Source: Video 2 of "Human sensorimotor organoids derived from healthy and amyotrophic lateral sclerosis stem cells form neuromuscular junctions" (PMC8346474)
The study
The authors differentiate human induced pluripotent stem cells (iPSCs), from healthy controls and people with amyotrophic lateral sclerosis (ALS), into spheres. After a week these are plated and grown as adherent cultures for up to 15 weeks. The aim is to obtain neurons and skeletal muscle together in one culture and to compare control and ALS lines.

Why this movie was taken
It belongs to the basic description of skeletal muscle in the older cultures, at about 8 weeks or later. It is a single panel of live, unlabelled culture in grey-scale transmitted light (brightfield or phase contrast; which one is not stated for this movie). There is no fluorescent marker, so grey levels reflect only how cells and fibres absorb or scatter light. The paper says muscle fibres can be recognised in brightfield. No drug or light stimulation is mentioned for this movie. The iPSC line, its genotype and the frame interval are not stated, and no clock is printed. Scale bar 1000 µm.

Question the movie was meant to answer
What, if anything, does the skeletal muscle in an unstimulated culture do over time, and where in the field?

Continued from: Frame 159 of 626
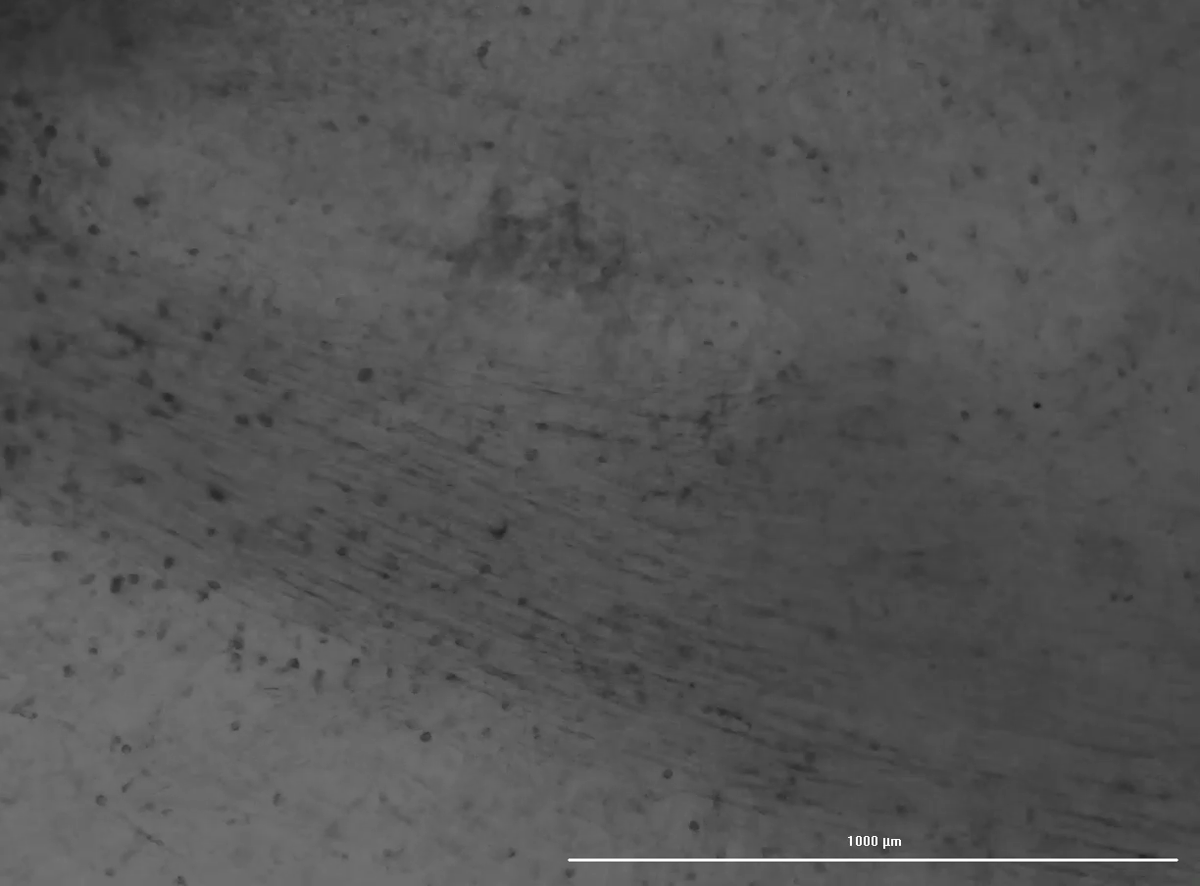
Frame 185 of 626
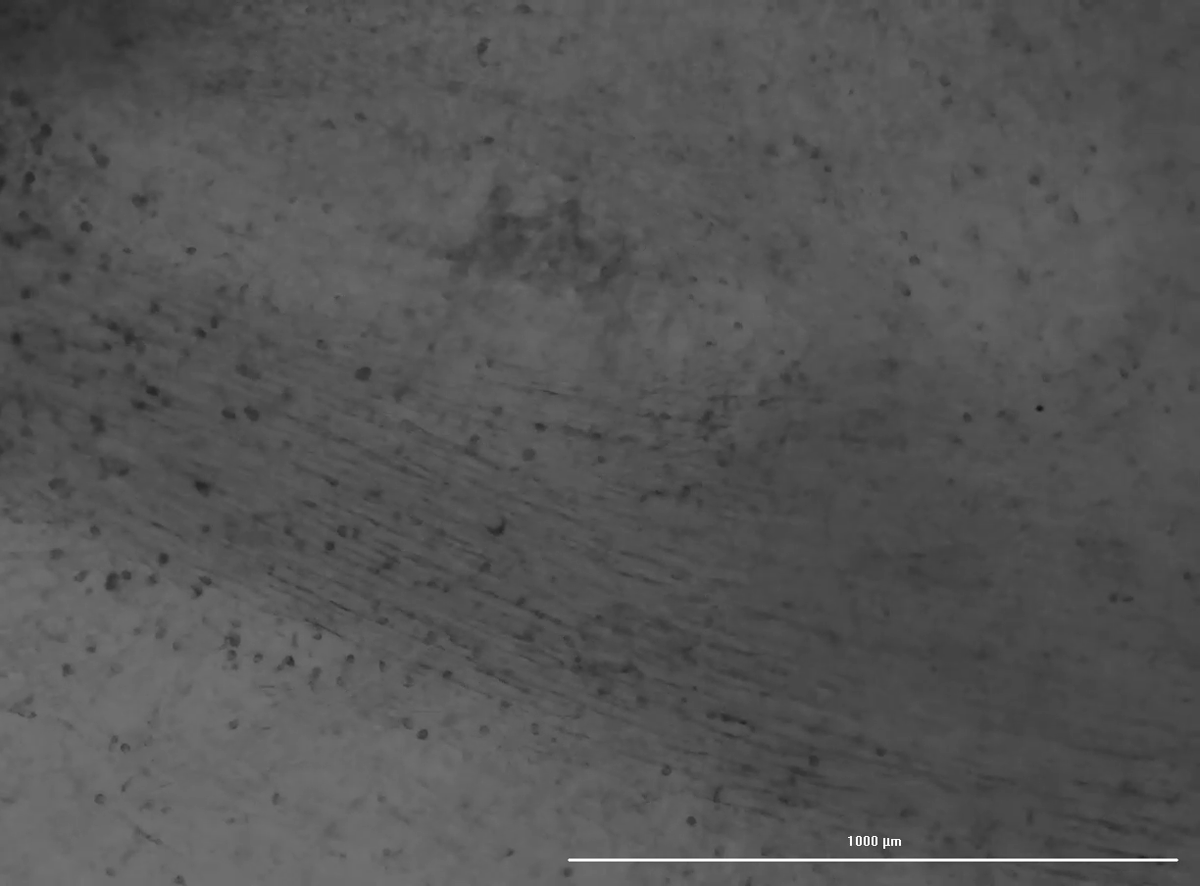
The tract does not settle straight to rest: a weak second contraction interrupts its relaxation. While the core of the crowded end is still lengthening by about 15-20 µm, cells beside the fanned-out end are pulled inward by roughly 10 µm, and the mid-tract, nearly fixed so far, slides with them: the crescent-shaped cell moves about 15-18 µm toward the crowded end. The core then shortens by some 10-15 µm before lengthening once more, so the stretch between crescent and core shortens by about 4%, far less than in the first contraction. The mid-tract and fanned-out side then slide back. By the end, core cells lie about 25 µm farther out than at the start, and those beside the fanned-out end a few micrometres farther out, so relaxation has advanced at both ends.

The mid-tract first slid this way at the very start of the first contraction too, and again the fanned-out side moves before the core, which hints at a similar order of activation. Probably only a few fibres between mid-tract and core fired again, or more fired weakly while calcium release was still recovering. Simple elastic recoil is less likely to reverse like this, although tension shifting between the two ends could contribute. Nerve-driven and spontaneous muscle firing remain indistinguishable.

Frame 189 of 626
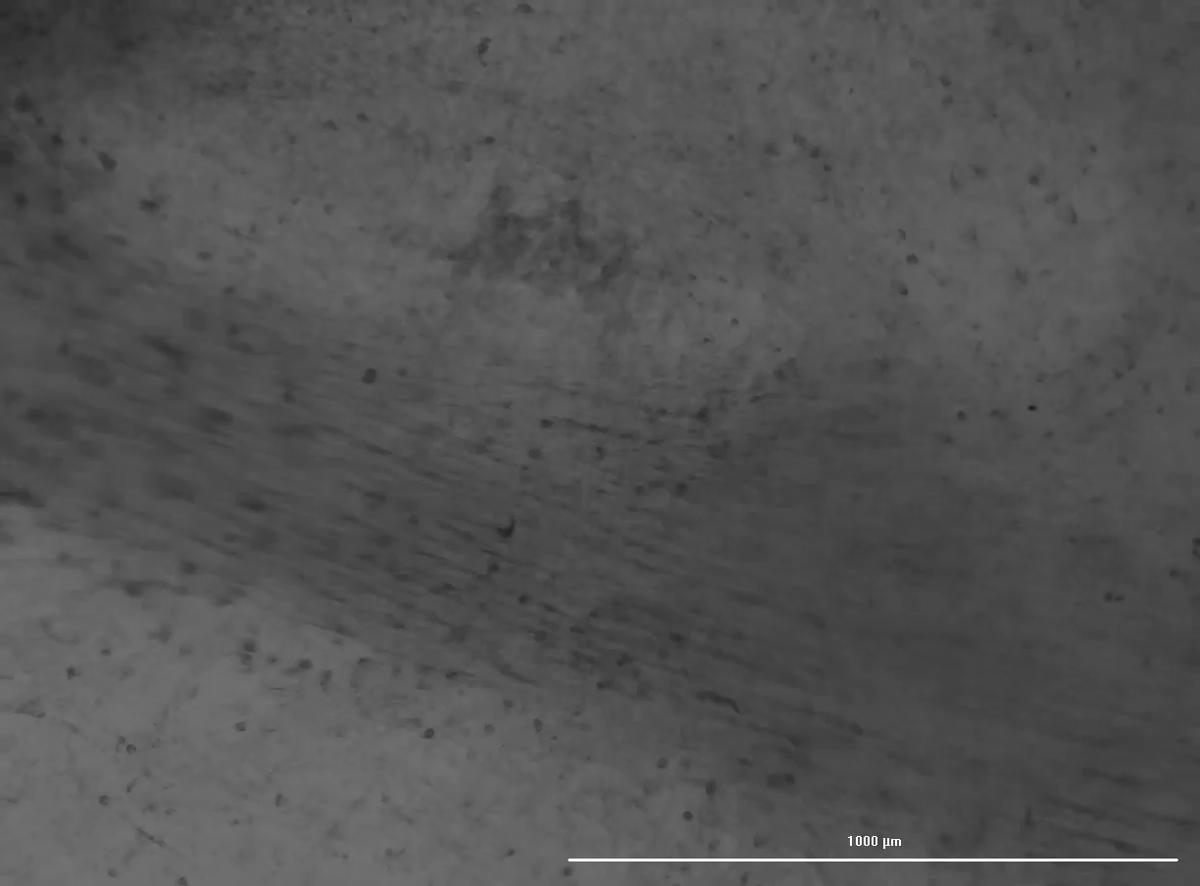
The muscle tract is contracting strongly again, only four frames after its last weak movement, so the first large contraction was not a one-off. The pull is greatest in the core of the crowded end, where cells travel roughly 80-110 µm inward along the fibres; their smeared outlines make this approximate. The lower fibres at the fanned-out end are drawn about 35-45 µm the opposite way and the flank cells above them some 10-12 µm. Cells at the lower edge move about 25-35 µm and those in the paler area below about 10 µm, consistent with dragging.

The crescent-shaped cell moves about 15 µm toward the fanned-out end, but the weak contraction had left it displaced the other way, so most of this brings it back to its starting place. The pulls therefore still meet close to mid-tract.

Calcium stores and membrane excitability have evidently recovered enough for another broad activation. Repeated motor-neuron bursts or spontaneous firing in coupled muscle could drive it, but two large contractions do not establish a rhythm. Both ends move here, without a visible lead by the fanned-out side.

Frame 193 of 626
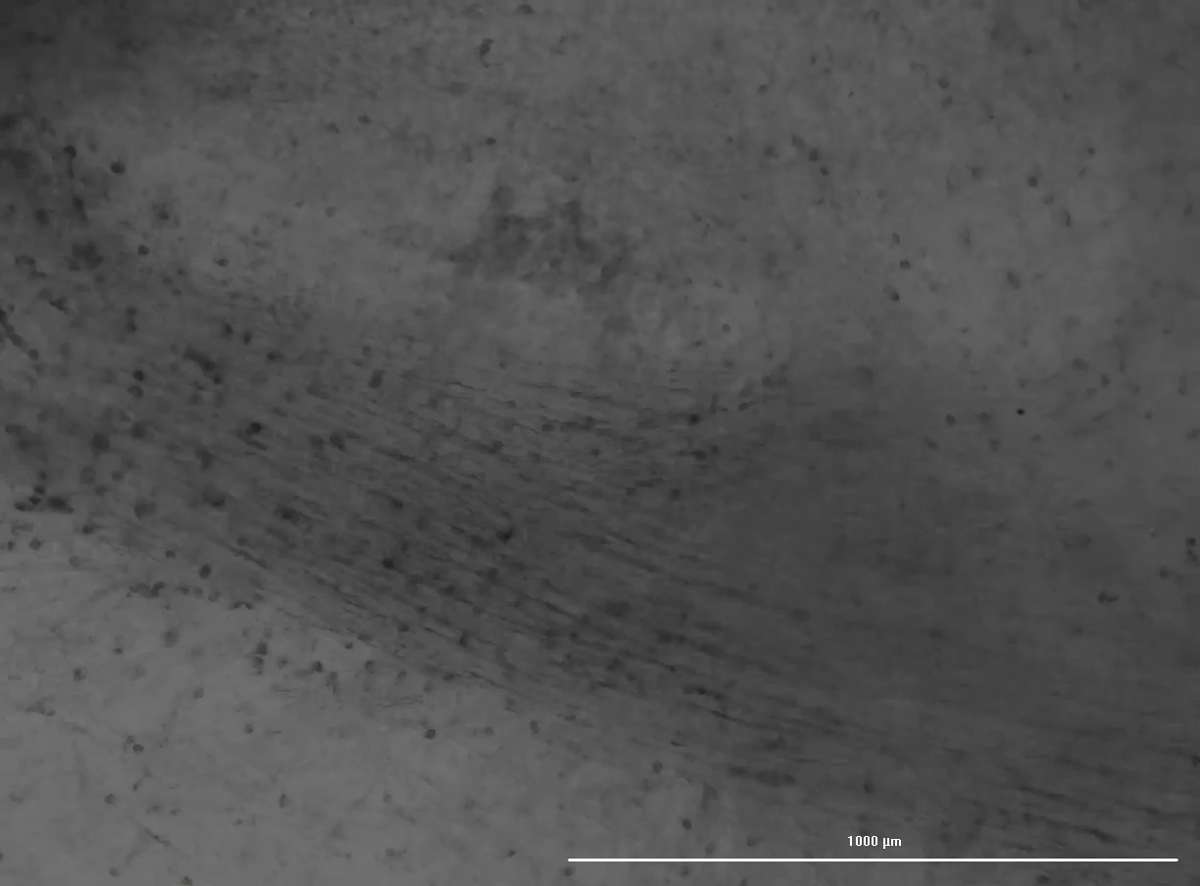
The tract is still shortening in this second contraction, which now closely resembles the first. Cells in the core of the crowded end are drawn another 50-65 µm inward along the fibres, somewhat less than in the previous step. Cells from outside the field are pulled into view there. The slowing may mean a peak is near, but nothing has begun to return.

The lower fibres at the fanned-out end move another 30-40 µm the opposite way and the flank cells above them about 20 µm, more than before, so fibres on that side are still building tension or were activated later. The crescent-shaped cell shifts by only about 10 µm or less, and the stretch between it and a core cell shortens by about 12%, so the pulls again meet near mid-tract.

The lower edge is dragged only 20-30 µm. The repeated pattern suggests that largely the same fibres are active again, with cross-bridge shortening slowing as stretched tissue resists. It does not reveal whether nerve or muscle triggers them.

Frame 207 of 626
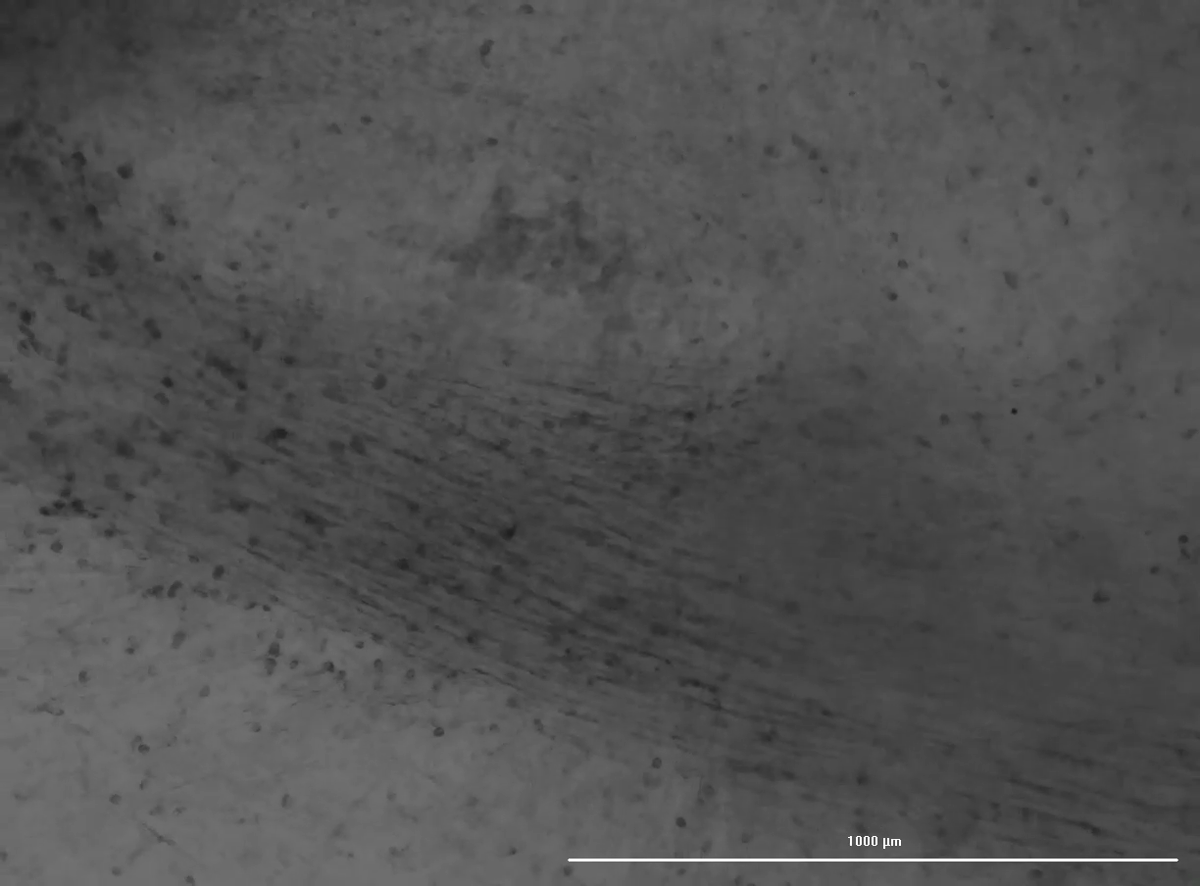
The tract holds its tension and then shortens further in small steps. Core cells at the crowded end slip outward by perhaps 5-10 µm, then advance about 25-30 µm inward, hold, and advance another 10-15 µm. Overall they move about 35-45 µm. The lower fibres at the fanned-out end are drawn about 20 µm the opposite way and the flank cells roughly 10 µm, mostly with the larger step. The stretch from the crescent-shaped cell to the core shortens by another 8-9%, and lower-edge cells follow by about 20 µm.

The first contraction was already relaxing within a few frames of its peak, so this one is more sustained. Probably the fibres are being re-excited before calcium is fully cleared, so successive pulls add together, as in an unfused tetanus. Alternatively, different fibres may join in turn. A burst of motor-neuron firing or repetitive firing of the muscle itself could do either.

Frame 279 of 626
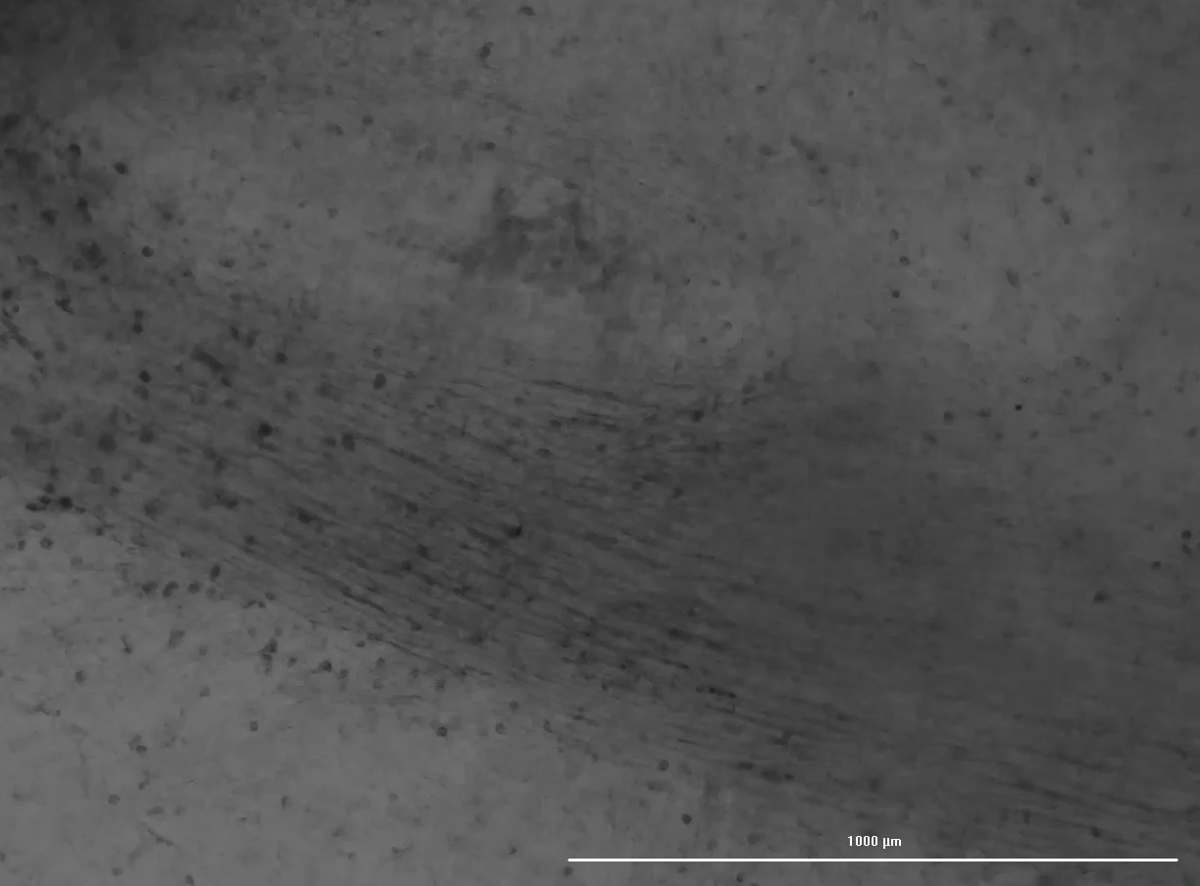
The tract stays contracted but slowly gives up tension: a small further shortening, complete by about frame 225, is followed by a long, smooth creep outward instead of the quick recoil that ended the first contraction. Core cells at the crowded end first edge inward by roughly 5-10 µm, then slide steadily out by about 20-25 µm, ending some 10-25 µm beyond where they began this interval. That is about 0.5 µm per frame, against 10-20 µm per frame or more before. Cells on the fanned-out side end about 8-18 µm the other way, and the stretch from the crescent-shaped cell to the core lengthens by about 8%. This undoes only the last steps of shortening, so most of it remains.

Many cross-bridges are therefore probably still attached. Repetitive firing may be waning, with fibres dropping out gradually, or calcium may be clearing slowly after the sustained activation; viscous yielding of the tissue could add to the creep. The stepwise pulls seen earlier are gone, which suggests smoother, more fused activity or none that adds force.

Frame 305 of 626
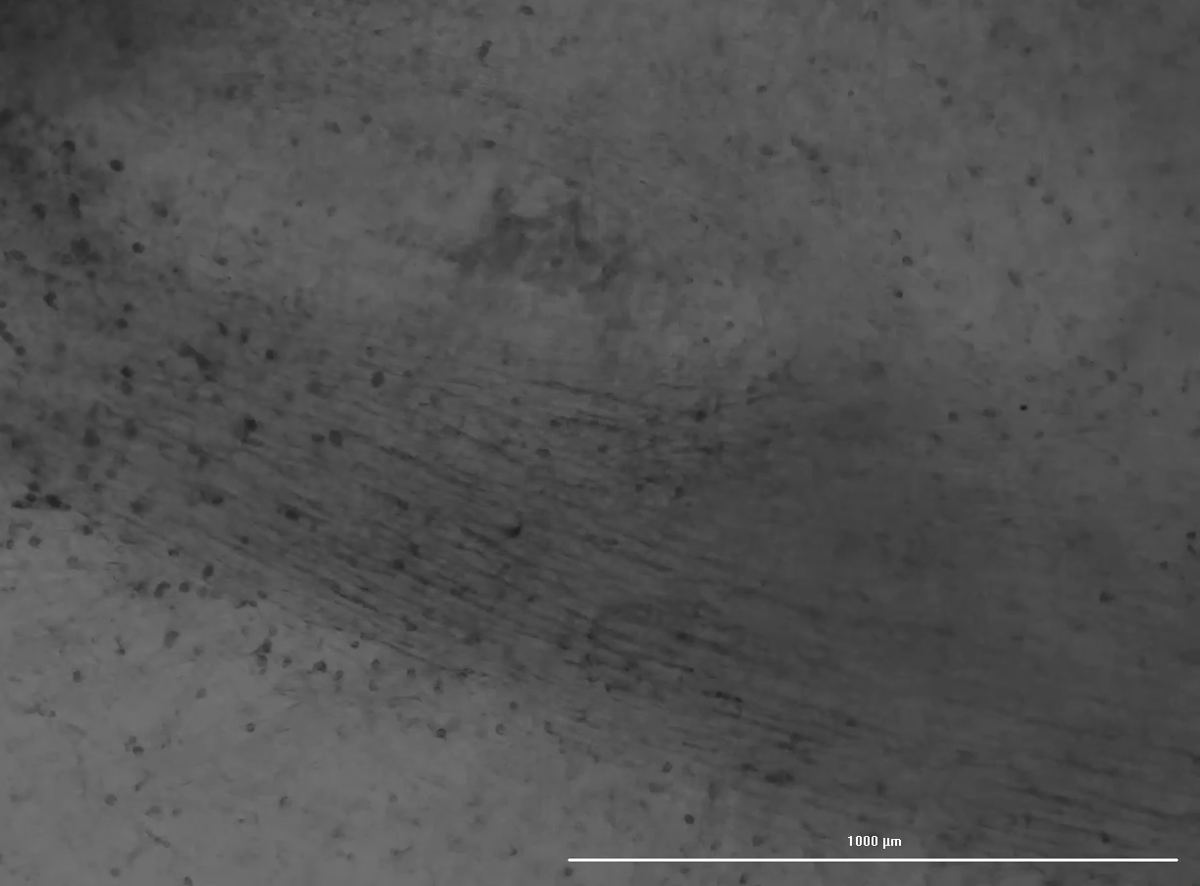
The tract goes on relaxing slowly and without interruption, and is still not back to rest. Core cells at the crowded end slide another 20-26 µm outward along the fibres, while the flank cells beside the fanned-out end return about 8 µm and the lower fibres there about 15 µm the other way. The crescent-shaped cell moves only a few micrometres, and the stretch from it to the core lengthens by about 5%. The core averages a little under 1 µm per frame, modestly faster than before but far below the earlier recoil.

By summing steps, the core has recovered only about a quarter of its second-contraction displacement. Upper- and lower-edge cells closer to mid-tract move about 4-10 µm, so the core is again where most tension is being released.

No renewed pull is visible, which fits waning excitation, with calcium returning to the sarcoplasmic reticulum and cross-bridges gradually detaching. The slight acceleration at both ends makes purely passive, viscous yielding less likely, since that should slow down, but does not exclude a contribution.

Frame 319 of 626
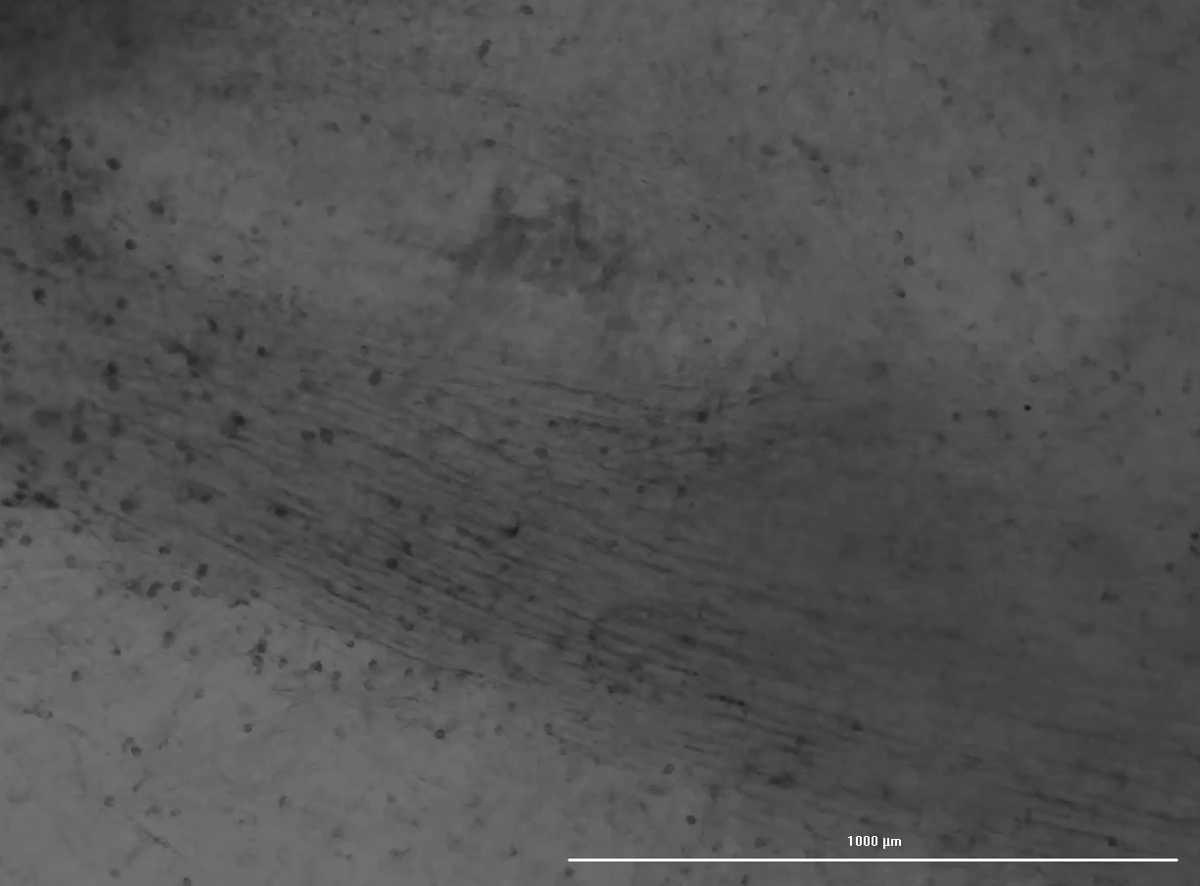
The tract is relaxing faster but still smoothly, with no renewed pull visible. Core cells at the crowded end slide roughly 16-20 µm further outward in only 14 frames, about 1.2-1.4 µm per frame against a little under 1 before, while cells beside the fanned-out end return about 5-6 µm and the lower fibres there about 8-12 µm the other way. The crescent-shaped cell barely moves, and its distance to the core grows by about 4%. Lower-edge cells follow by only about 10 µm. By summing steps, the core has regained about a third of its second-contraction displacement.

This second speed-up further weakens passive viscous yielding as the main cause. More probably, excitation is waning and force is lost at an increasing rate as calcium falls and cross-bridges detach. In isolated skeletal muscle held at fixed length, force after a tetanus falls slowly at first, then quickly once sarcomere lengths become uneven [PMC11929500], so the tract, though free to lengthen, may be approaching a similar faster phase; the gradual drop-out of active fibres would look similar here.

